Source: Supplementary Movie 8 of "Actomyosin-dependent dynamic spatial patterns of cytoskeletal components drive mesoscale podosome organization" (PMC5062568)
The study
The authors film podosomes, micron-sized adhesive structures with an F-actin core surrounded by integrins and adaptor proteins such as vinculin and talin, in human monocyte-derived dendritic cells. Many podosomes sit together in a cluster on the cell's underside. They use image correlation to measure whether and how podosome components move within a cluster.

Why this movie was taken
It is a recording of one adaptor protein in an untreated cell. The cell expresses vinculin-GFP and sits in a glass-bottom dish at 37°C. Confocal frames were taken every 15 s; the printed clock runs from 0 to 21 min. Right: vinculin-GFP fluorescence (grey), shown as a 10-frame moving average. Left: the same series filtered to remove immobile signal, overlaid with arrows calculated over sliding 10-frame (2.5 min) windows. Arrow direction gives the measured direction of movement; arrow size and colour give speed (blue 0.00 to red 0.20 µm/min). Scale bar 10 µm.

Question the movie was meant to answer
Does vinculin signal show measurable movement in this cell, and if so, where, in which directions and how fast, and does this vary with time?

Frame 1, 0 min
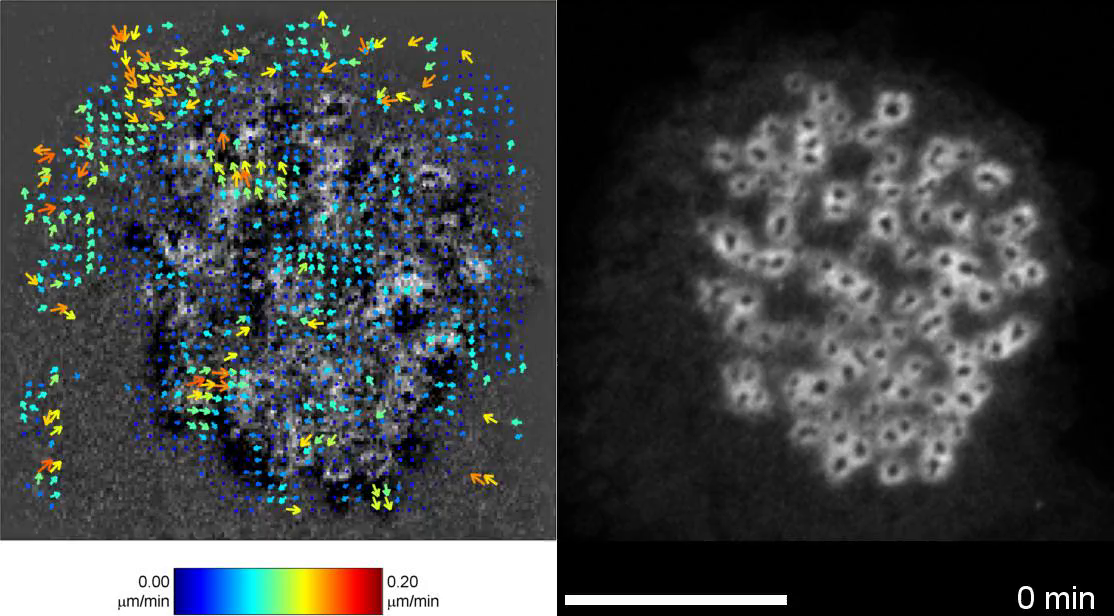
This dendritic cell is gripping the glass with a cluster of several dozen podosomes. In each one, vinculin-GFP marks the adhesive ring, where vinculin links talin-bound integrins to actin, while the unlabelled F-actin core appears as a dark centre. From other work, the core's centre is branched, Arp2/3-associated actin; two sets of filaments radiate from it, ventral ones that bind vinculin and dorsal ones, crosslinked by myosin IIA, that link neighbours [PMC6858452]. Vinculin exchanges with the cytosol, so a ring can persist while its molecules turn over. The experiment asks whether vinculin also moves directionally through the cluster, perhaps with that actin network.

The cluster is already mature, about 15–18 µm across, and many rings touch or share walls, leaving scattered podosome-free gaps. Dimmer, diffuse vinculin extends beyond it into the surrounding thin cell margin. Over this first 2.5-min window, most of the cluster's vinculin shows little net movement, but local patches move coherently at roughly 0.10–0.16 µm/min: one flank patch points into the cluster, while another in its interior points toward the edge. Transport therefore looks local rather than cluster-wide. Ring assembly on one side and loss on the other could also produce such vectors. In the upper-left margin, neighbouring vectors already agree and point toward the cluster at about 0.1–0.14 µm/min, as retrograde actin flow would; elsewhere in the dim margin they are scattered and less trustworthy.

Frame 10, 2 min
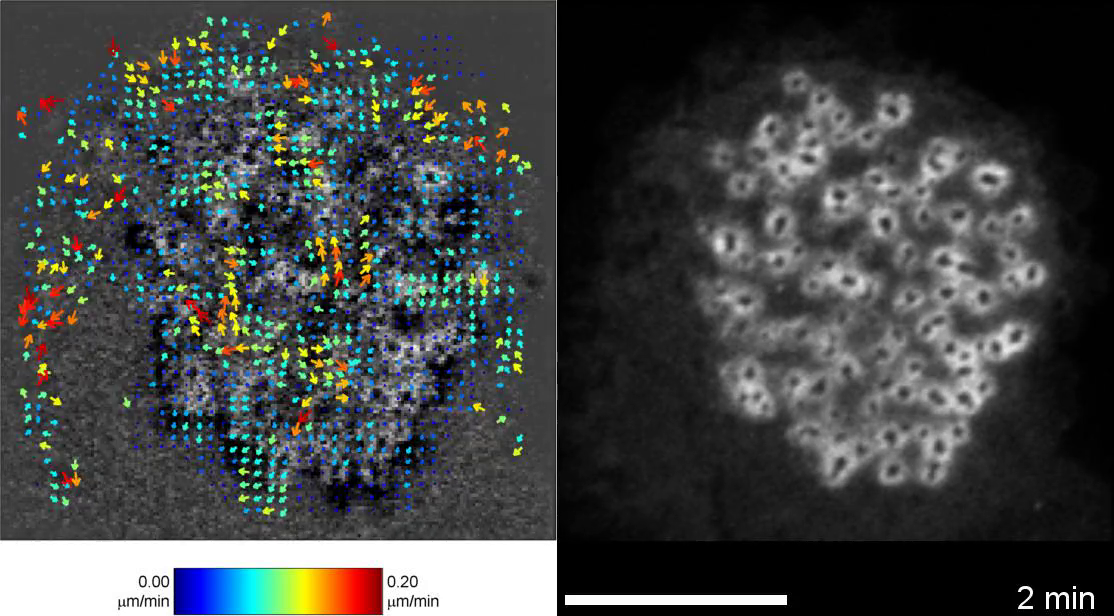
Vinculin keeps moving in short-lived local streams while the adhesions carrying it mostly stay put. The inward-pointing flank patch lasts past 1 min and then dies away. A neighbouring patch just inside the cluster takes over, running almost at right angles to it and approaching 0.2 µm/min before weakening. The earlier edge-directed interior patch also fades, leaving slower, sideways movement, while a new stream appears near the cluster centre and persists. Because successive windows overlap, these handovers may be sharper than they look.

Most rings keep their places, but several in the lower-left interior dim and lose definition, and a small group near the upper-left edge rearranges, so some vectors there may reflect ring remodelling. The central and newer flank streams lie largely over podosome-poor gaps, fitting vinculin carried on actin filaments between podosomes. Local, changing myosin tension could redirect such flow, but neither actin nor myosin is labelled here.

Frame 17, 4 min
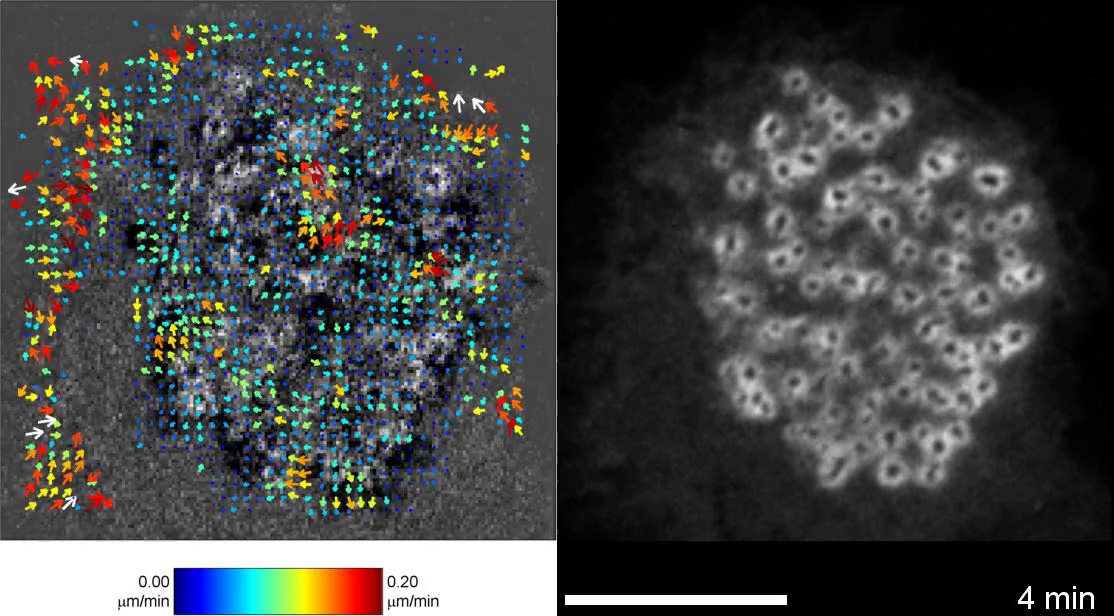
The cluster keeps redirecting its vinculin while most podosomes hold their places. The central stream that persisted through the last interval strengthens to near 0.2 µm/min, then gives way to two diverging branches in the upper interior: one heads toward the upper edge, the other turns more sideways. The lower-left stream weakens, while a slower patch, roughly 0.12–0.15 µm/min, gathers at the adjacent flank. Neighbouring vinculin stays nearly still, so whole-cell drift cannot explain this.

The upper branches lie over or beside rings, which weakens the earlier link between flow and podosome-poor gaps. Pulling by the actin network linking podosomes could contribute. So could a travelling wave of recruitment: in other work, F-actin and vinculin in single podosomes rise and fall over several minutes, and neighbours are coordinated in waves [PMC10202956]. A few lower-interior rings dim further, so adhesion turnover continues locally.

The upper-left margin again shows coherent movement toward the cluster, briefly near 0.2 µm/min, possibly retrograde actin flow. Along the dim outer side, fast vectors with mixed directions are probably mostly noise.

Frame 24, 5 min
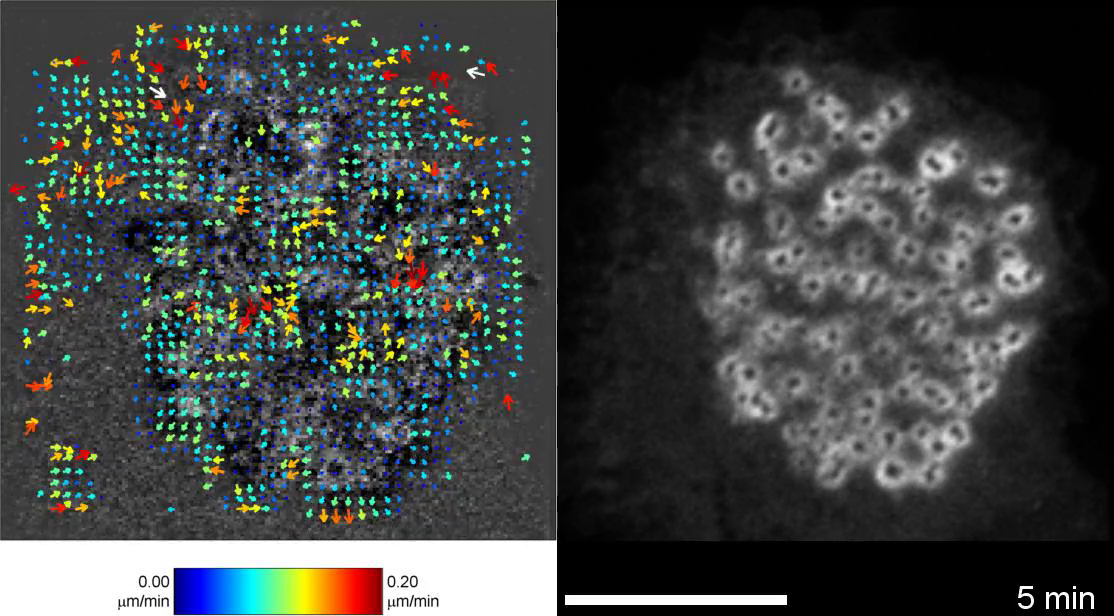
The cluster again redirects its vinculin within about a minute, while its lower border begins to push outward. The stream heading toward the upper edge turns sideways and slows to roughly 0.12 µm/min. The flank patch at lower left first accelerates to near 0.2 µm/min, then breaks up. Just inside it, vinculin now moves largely the opposite way, toward the lower part of the cluster, while another fast downward stream appears in the opposite half of the interior. Such reversals argue against a fixed track or steady cluster-wide flow. They fit a linked actin network in which the balance of pull keeps shifting, probably through local myosin contraction or as individual cores strengthen and weaken.

At the lower edge, outward vectors near 0.2 µm/min persist for most of the interval. The ring just inside them brightens and the cluster border there advances about 0.2 µm, so these vectors probably reflect vinculin being added on the outer side rather than flow past a fixed edge. Elsewhere, one ring in the left interior dims, while adjoining rings near the right edge brighten.

In the upper-left margin, inward-directed movement becomes more extensive, then slows. This makes retrograde actin flow somewhat more plausible, though neighbouring vectors still disagree.

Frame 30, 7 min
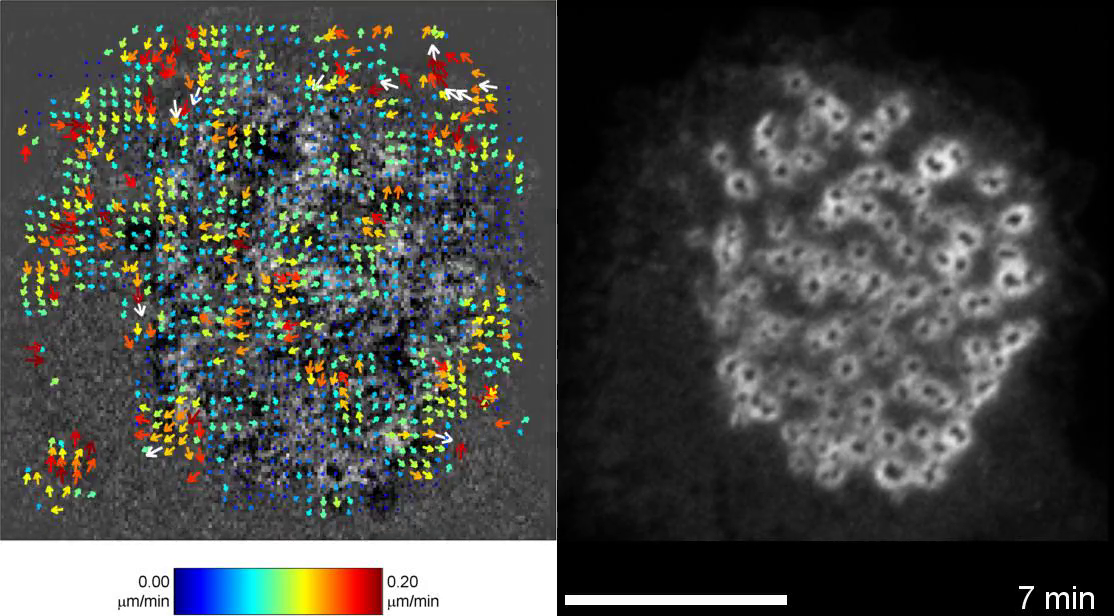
Vinculin is now moving in opposing streams only about 2 µm apart, roughly the spacing between podosomes. The fast downward stream in the right interior dies out, and vinculin there later moves mainly toward the upper edge. The lower-left interior stream also fades. Near the centre, a rightward stream approaching 0.2 µm/min then develops just above a leftward one. Stage drift or whole-cell movement could not produce such neighbouring opposites, which instead suggest local tugging between linked podosomes, perhaps by myosin.

Along the lower flanks, vinculin gathers into patches directed largely outward, while the lower centre stays nearly still. At the lower-left corner the existing cores barely shift, but a narrow extension of vinculin grows out beyond them and the border creeps outward at roughly 0.1 µm/min, close to the speed of the vectors. Building of adhesion material on the outer side is therefore the likelier cause there than transport past fixed rings. One elongated ring near the upper-left edge opens into an arc, so adhesion remodelling goes on elsewhere too. Inward movement persists in parts of the upper-left margin, but the upper-right margin's very fast, conflicting vectors remain unreliable.

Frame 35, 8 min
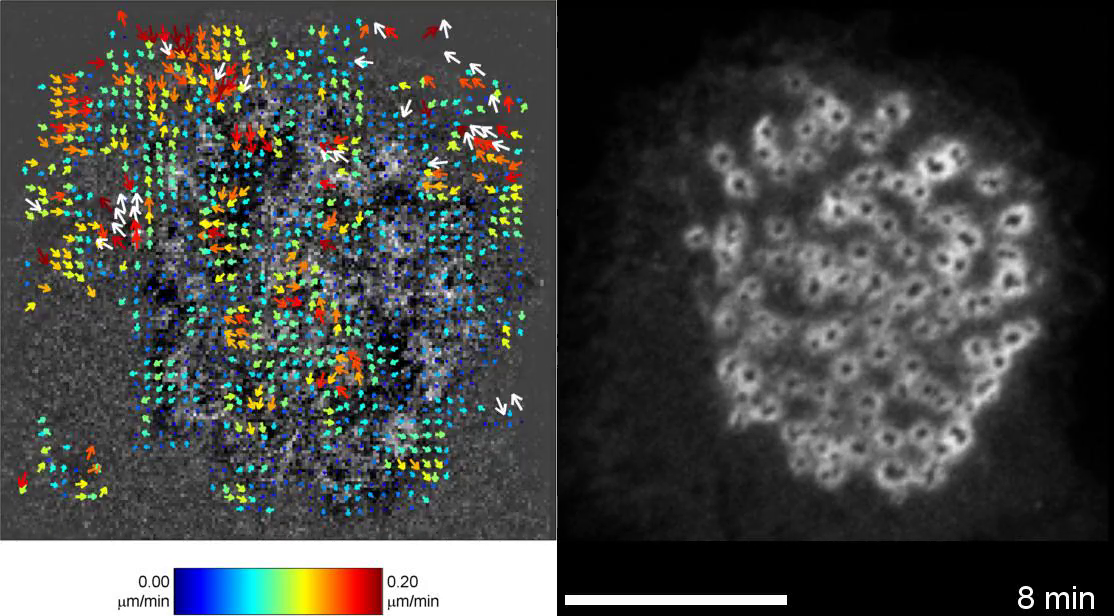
The dendritic cell is adding adhesions while vinculin movement in its upper-left margin becomes more orderly. Just outside the cluster's left flank, a faint vinculin patch sharpens into a small ring with a dark centre within about a minute, consistent with podosome assembly around a new actin core. The very fast arrows beside it may therefore reflect vinculin recruitment rather than transport. A second ring with a dark centre sharpens in the upper-left interior, close to the open arc.

Along the upper-left margin, vectors now turn with the cell edge to point mostly toward the cluster, at roughly 0.13–0.2 µm/min. This strengthens the case for retrograde actin flow there, though actin is unlabelled; the upper-right margin still disagrees.

Inside, the leftward member of the opposing pair strengthens, then breaks up, while its rightward partner shrinks. The lower-left outward patch disappears and the lower-right one slows. A downward stream near 0.2 µm/min grows in the upper-left interior, beside slower upward movement along the flank. It runs right beside the sharpening ring, so recruitment there explains it at least as well as local tugging between podosomes.

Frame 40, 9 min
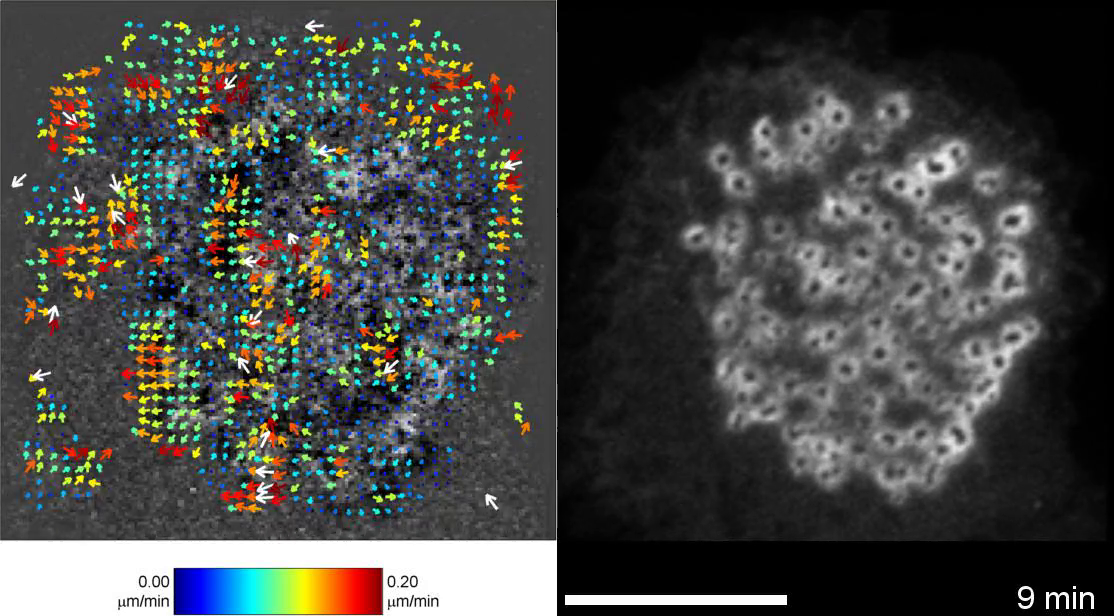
The cluster is renewing an outward vinculin stream at its lower-left flank, where the earlier patch had died away. Over about a minute the vectors there align and speed up from roughly 0.08 to 0.15 µm/min. The cores of the bordering podosomes hold their places, but the outer wall of one flank ring brightens, and the extension at the corner now encloses a dark slit, probably a small new podosome. Vinculin being added on the outer side therefore accounts for the stream at least as well as a myosin-driven pull past anchored adhesions. The lower-right patch disperses and the upper-left downward stream fades. Just below it, leftward flow shifts deeper into the interior and reaches about 0.2 µm/min, and a fast, uneven patch appears at the lower edge.

The newly formed left-flank podosome persists and its ring brightens. Fast vectors beside it slow and lose alignment, supporting vinculin recruitment as part of their cause. Beyond it, margin vectors point mostly toward the cluster, consistent with continued retrograde actin flow. Meanwhile, a faint ring near the cluster's top and another by the open arc largely disappear, so assembly and loss proceed together.

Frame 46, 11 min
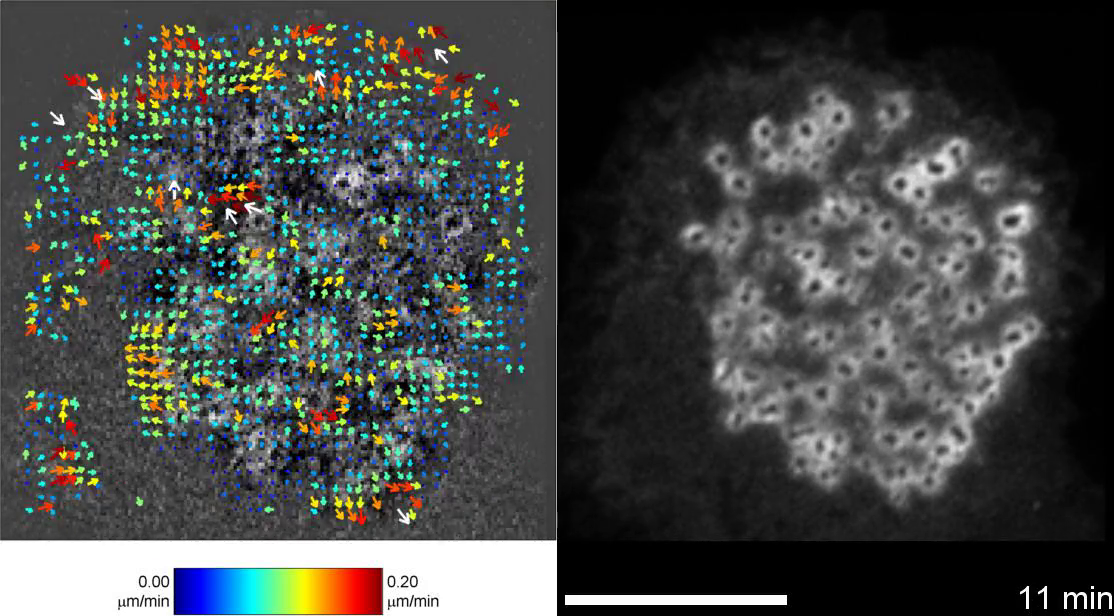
The cluster sustains its lower-left outward vinculin stream while much of the faster interior movement subsides. That stream speeds up to roughly 0.18 µm/min, then eases to about 0.12 without turning. Beneath it, the outer wall of the flank ring thickens into a bright bar and the corner border advances about 0.2 µm, so much of this stream is probably outward growth of the adhesions themselves. Tension on the linking actin could drive that growth, but the movie does not report it.

In the lower interior, an upward stream climbs to about 0.2 µm/min and breaks up within roughly a minute. Vinculin then streams leftward above 0.2 µm/min in the upper-left interior, largely across a podosome-poor gap, consistent with transport along actin between podosomes. A ring just below that gap becomes clearer, however, so recruitment could contribute. Another outward patch forms along the lower edge, where vinculin extends beyond the border rings. The open arc near the upper-left edge closes into a ring with a dark core, so that podosome reorganised rather than disappeared.

The new left-flank podosome persists while the vectors beside it slow to about 0.1 µm/min or less, as expected if recruitment is finishing. Inward movement continues in parts of the upper-left margin, with sideways vectors alongside.

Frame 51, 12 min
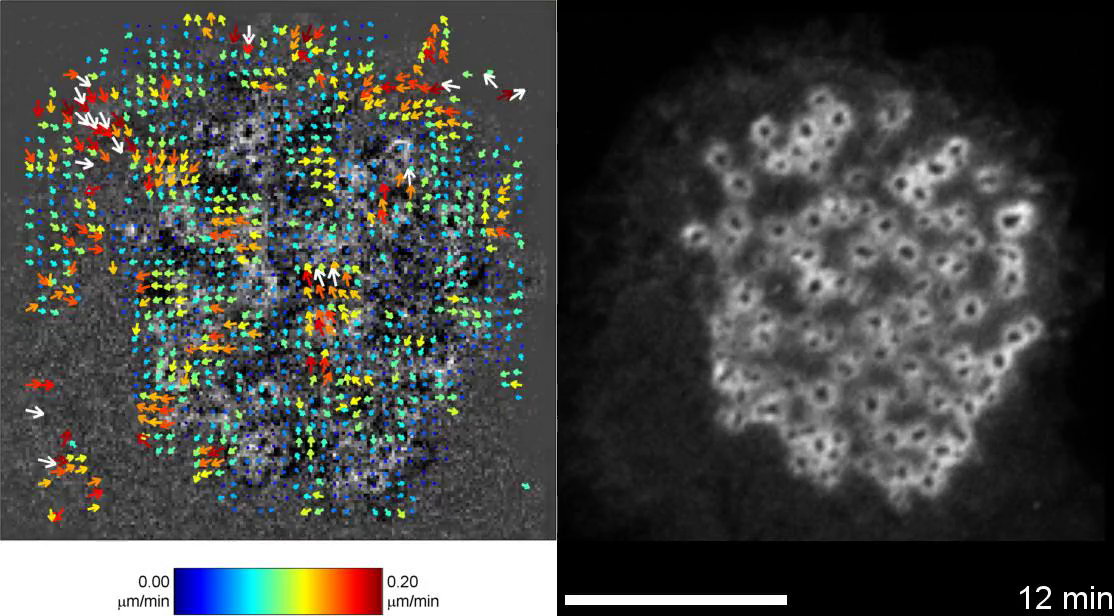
The cluster shifts its strongest vinculin movement to the centre. Scattered upward vectors there align over about a minute into a stream roughly 4–5 µm long, exceeding 0.2 µm/min at its leading end. It crosses rings as well as a podosome-poor gap, and those rings barely move, so remodelling of one adhesion is unlikely to explain its whole length. Pull transmitted through actin linking several podosomes fits better, though a wave of recruitment passing over them could look the same and actin is not labelled.

The upper-left interior stream slows to about 0.14 µm/min and shifts deeper into the cluster. The lower-left outward stream weakens, then outward movement returns farther down that flank. There a second small ring appears just outside the first corner ring, so step-by-step assembly at the border can explain these vectors. Separate patches elsewhere in the left half also point outward.

A faint ring appears in the upper interior gap, probably a nascent podosome, with modest vectors beside it that could include recruitment. Upper-left margin vinculin moves inward faster, above 0.2 µm/min in places, consistent with retrograde flow, although the signal there is weak.

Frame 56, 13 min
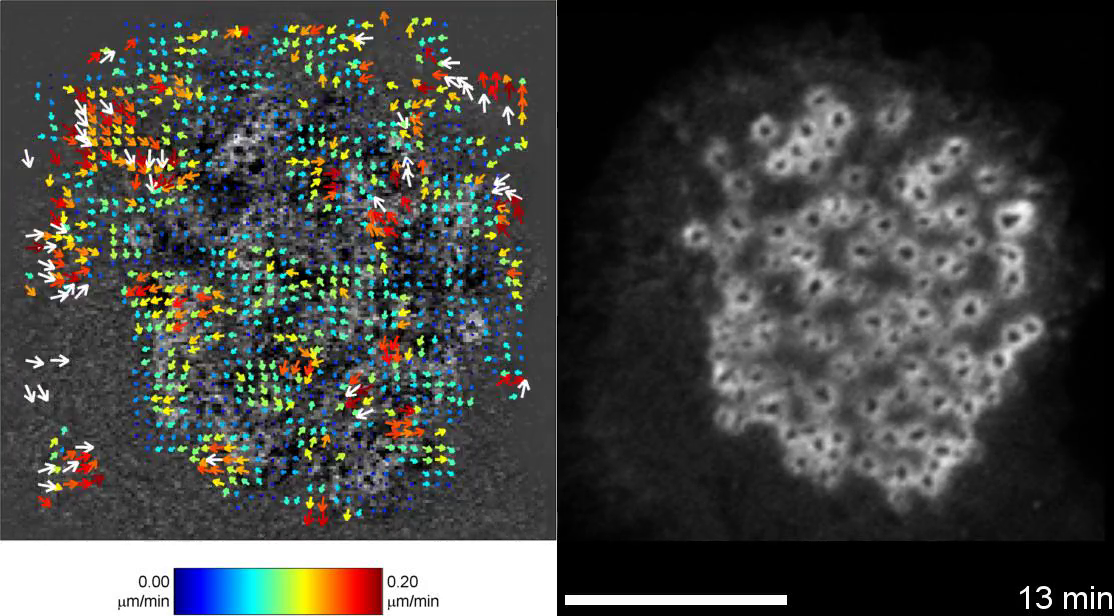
The cluster's pull on vinculin moves away from the centre again. The central upward stream holds its direction for about 45 s, then slows to roughly 0.1 µm/min, while nearby rings barely shift. The leftward upper-left interior stream also subsides. Outward movement at the mid-left flank instead speeds up to about 0.18 µm/min and reaches deeper into the cluster, and an upward stream in the upper-right interior extends inward at 0.2 µm/min or more. This fits local tension, probably from myosin, relaxing in some links between podosomes while rising in others.

In the upper-left margin, inward movement becomes a broad, coherent stream reaching the cluster border at above 0.2 µm/min, strengthening the case for retrograde actin flow. However, a border ring beneath its inner end dims, so adhesion loss may contribute to the fastest vectors there.

The nascent podosome in the upper interior gap persists; vectors beside it briefly quicken but disagree in direction, which suits recruitment or local tugging.

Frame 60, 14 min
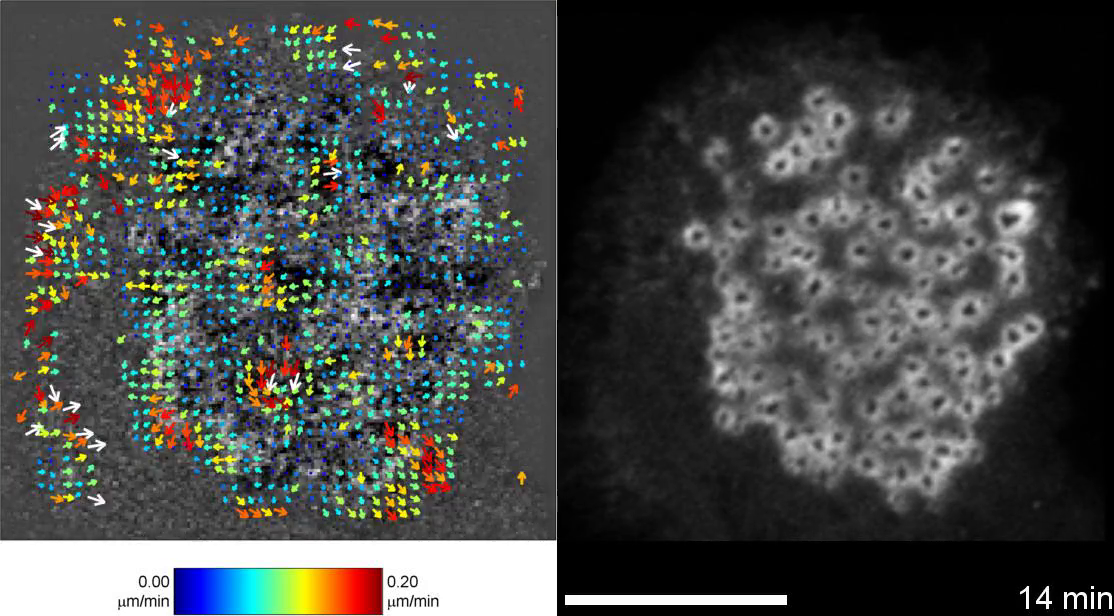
The cluster now concentrates vinculin movement in its lower interior as the earlier streams relax. A modest downward patch left of the lower centre strengthens over about 30 s from roughly 0.1–0.15 to above 0.2 µm/min and stays fast, while nearby rings scarcely shift. Meanwhile the mid-left outward stream slows to about 0.1 µm/min but spreads into a longer leftward band toward the centre, and the upper-right upward stream fades. This continued handover fits tension moving among linked podosomes, probably through myosin, with uneven ring exchange still possible.

Outward movement builds at the lower-right flank, reaching about 0.2 µm/min, where a faint partial ring is taking shape just outside the older ones, so recruitment to a new podosome probably contributes. At the lower-left corner, the inner of the two small rings has gone and the outer remains: adhesion shifts outward by replacement.

The upper-left margin keeps sending vinculin inward, more slowly over much of that stream, as expected if retrograde actin flow varies. Interior vectors point back toward it near the border rings, two of which have faded. Converging transport alone should enrich vinculin there, so adhesion loss probably shapes these vectors. The nascent upper-interior podosome persists.

